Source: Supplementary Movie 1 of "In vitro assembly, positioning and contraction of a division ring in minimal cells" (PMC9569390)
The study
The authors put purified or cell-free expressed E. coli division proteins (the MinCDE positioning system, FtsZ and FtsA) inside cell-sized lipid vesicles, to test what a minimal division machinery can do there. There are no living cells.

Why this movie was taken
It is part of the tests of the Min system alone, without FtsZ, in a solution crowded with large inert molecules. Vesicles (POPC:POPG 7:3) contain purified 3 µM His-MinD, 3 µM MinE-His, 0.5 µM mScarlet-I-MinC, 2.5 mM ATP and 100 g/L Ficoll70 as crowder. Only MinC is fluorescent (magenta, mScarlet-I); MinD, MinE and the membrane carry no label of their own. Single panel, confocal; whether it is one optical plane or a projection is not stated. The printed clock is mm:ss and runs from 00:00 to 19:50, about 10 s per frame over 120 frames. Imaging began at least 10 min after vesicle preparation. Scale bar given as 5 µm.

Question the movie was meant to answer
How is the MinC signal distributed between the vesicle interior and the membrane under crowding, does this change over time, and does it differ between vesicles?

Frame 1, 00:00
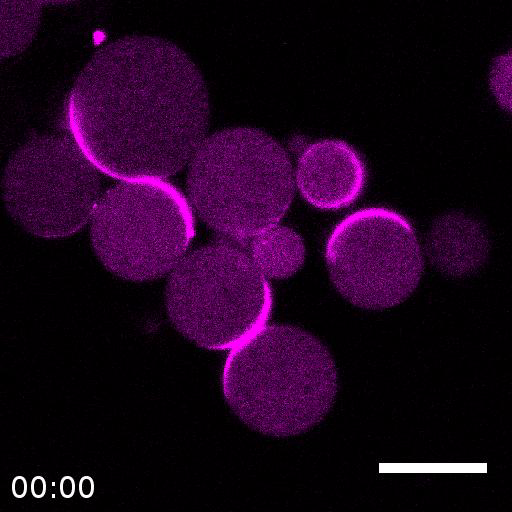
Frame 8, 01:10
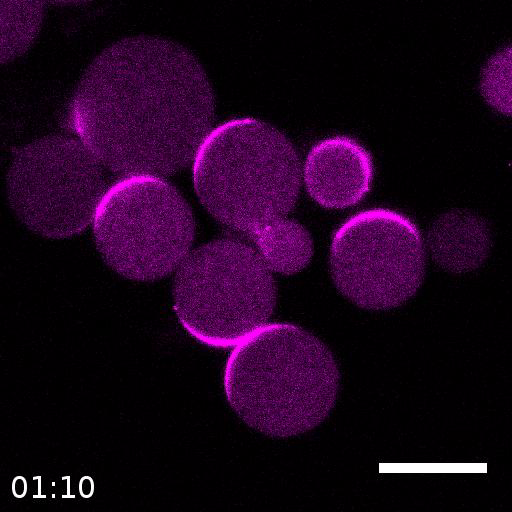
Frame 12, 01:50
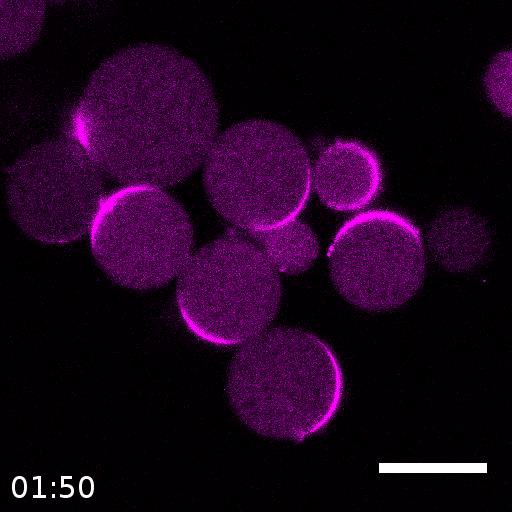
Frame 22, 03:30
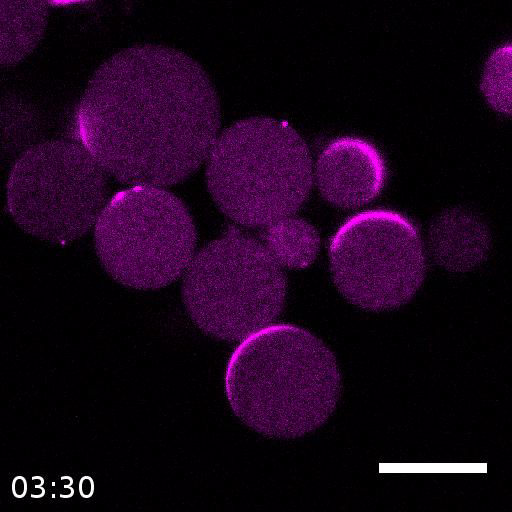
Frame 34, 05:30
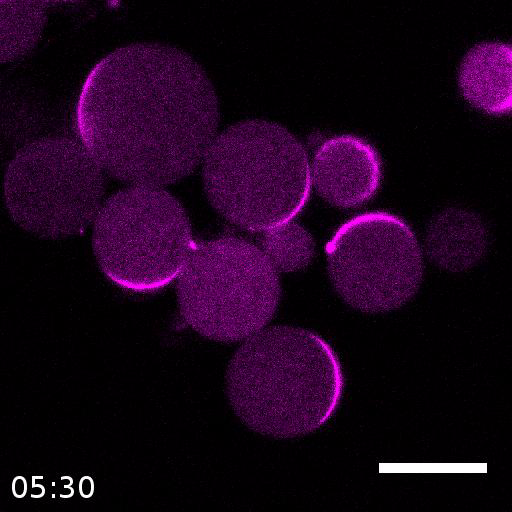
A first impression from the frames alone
One sealed compartment switches from a travelling MinC crescent to whole-compartment bind-and-release pulses. Frames: a clear crescent creeps around this vesicle until about 02:10 and is lost from view by 02:40. The rim then stays nearly bare while the notes record lumen swings of about 40 s and growing amplitude. From about 05:20 the lumen brightens, and from 05:50 MinC alternates between a half-to-full rim with a dark lumen and a bare rim with a bright lumen until 19:50. Known from other work (cited in the summary): in lipid droplets, pulsing came before travelling waves, so this order is reversed. Inference: the growing swings look like an oscillatory instability taking over from a wave, perhaps because the effective MinD:MinE balance or the ATP/ADP ratio drifted across a mode boundary. A bright particle sits in the adjoining cleft around 05:00-05:40, so a local event cannot be excluded.

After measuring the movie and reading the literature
A protein cap dissolves into whole-vesicle pulsing
In one of eight tracked lipid vesicles, a slowly drifting patch of a bacterial division protein gave way over about five minutes to regular pulses in which up to half of the protein went onto the membrane and then came off again, while five neighbours showed no such change.

One of eight tracked vesicles clearly switches pattern; five show no such change, one changes only its rhythm, and one could not be followed. The cause is untested: there is no z-stack, no ATP readout and no MinD or MinE label.

Min proteins shuttle between the inner face of a vesicle and its interior, so interior brightness of labelled MinC reports how much is bound anywhere on the membrane, including parts outside the imaged plane, provided the interior is well mixed. For the first two minutes the vesicle carries one crescent that drifts at only 0.7 degrees per second, against 4.7-5.0 for the circling wave in the lowest vesicle. It is a slow cap rather than a fast travelling wave. If total MinC was unchanged, about 28% is bound, nearly constantly. From frame 16 the rim looks bare while about a quarter seems still bound, so the cap has probably left the plane.

Meanwhile the interior breathes. The first cycles are near noise, but from about frame 17 the swings grow clearly, reaching 20 units; a growing 41 s oscillation explains 85% of the variance left by a line. At frames 33-36 the swing jumps to 55 units. Sixteen pulses follow at 52.7 s, each binding up to half the MinC and then releasing it to a flat plateau. Size does not change at the switch and five neighbours' interiors stay steady, so a focus change cannot explain it.

Measurements that weigh against a simple story: rim excess per unit of interior loss is lower for the early cap than for the pulses, so content exchange is not excluded, although a tilted cap would do the same; the rim and interior rise together during the growth phase; another vesicle reaches p = 0.04 for a faint rhythm in the early window; and only an exponential envelope was tried. A bright particle in the cleft could have triggered the last step. The largest vesicle changes period at about the same time (32.5 to 27 s), but it was already oscillating, its period may be aliased, and a shared trigger or coincidence stays open.

The source paper plots three neighbours from this field but not this vesicle, and the passages found do not mention a switch into pulsing. Switching in vesicles is known: Godino et al. show pulsing changing to other behaviour, and droplets go from pulsing to standing to travelling waves. What is left as new is the direction and the growth phase, in one vesicle. None of four other movies repeats it, and they test it poorly.

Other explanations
A) Plane or orientation change only. For: the cap does leave the plane at frames 14-16. Against: lumen swing rises about ninefold, radius and neighbours steady. Explains the bare rim, not the pulsing: 0.05.
b) Fusion, leak or content exchange near frame 33. For: lumen reaches a new level; vesicle touches neighbours; rim excess per unit of lumen loss is lower for the early cap (about 9-14 in frames 2-11) than for pulses (about 13-22), as would happen if total MinC had been lower, or if the cap was tilted out of plane. Against: swings grow before the jump, radius unchanged, plateau flat for 14 min. Not excluded: 0.12.
c) Kick by the bright particle in the cleft (frames 29-36). Against as sole cause: growth is clear from about frame 17. May have triggered the last step: 0.15.
d) Shared trigger (light, temperature, medium). For: the largest vesicle's change falls within about a minute. Against: its period falls while T's rises, and five vesicles do not respond, which also excludes a clock error: 0.15.
e) Bleaching or normalisation: plateau 109-112 with each of three single references: <0.02.

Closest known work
Nearest, opened: PMC6823393 (Godino 2019): Min waves in liposomes 'switching from one oscillation mode to another'; Fig. 4a pulsing changing to a different behaviour, 4c-d pulsing weakening, with ATP depletion suggested for damping. Same: mode switching in sealed vesicles read by MinC. Different: the captioned switch leaves pulsing, here pulsing is entered after a growth phase. Its figures and movies were not seen and may contain the reverse.
PMC6667215 (Kohyama 2019; opened by keyword): droplets go pulsing -> pole-to-pole -> travelling; theory separates homogeneous oscillation from wave mode. Different: opposite order.
PMC9177070 (Takada 2022; opened by keyword): standing/travelling transitions with MinE level and reaction constants, hysteresis. Different: not into pulsing.
PMC4923923 and PMC8175580: abstracts only. The 2018 'Beating vesicles' paper was not found in PMC and not read.
Left as new: the direction (slow cap into pulsing) and the visible growth phase, in one vesicle.

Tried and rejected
First tracking used wrong seeds; redone in a check. Mass balance of rim excess against lumen loss was scattered and systematically lower for the early cap than for pulses: inconclusive, and it leaves content exchange open. The 'travelling wave' label was rejected (about 7 times slower than the circling neighbour). The 'lost' crescent was narrowed to 'out of plane'. A second full switch in the largest vesicle was rejected: it oscillated from frame 1 and only changes rhythm. A time-base error was rejected (periods move in opposite directions). The coarse lumen-rim correlation in T is +0.56 in frames 17-32 and weak (-0.35, -0.44) in two later windows, so it is a poor mode marker. The lumen gauge detects Movie 2's pole-to-pole rhythm (8%, correlation -0.82 to -0.99), so lumen swings alone do not prove pulsing; bare rims between pulses and a 50% loss do. No jump to 20% swings in 4 movies. Tests that could not be run: z-stack, separately labelled MinD and MinE, ATP readout, counts over many Min-only fields.

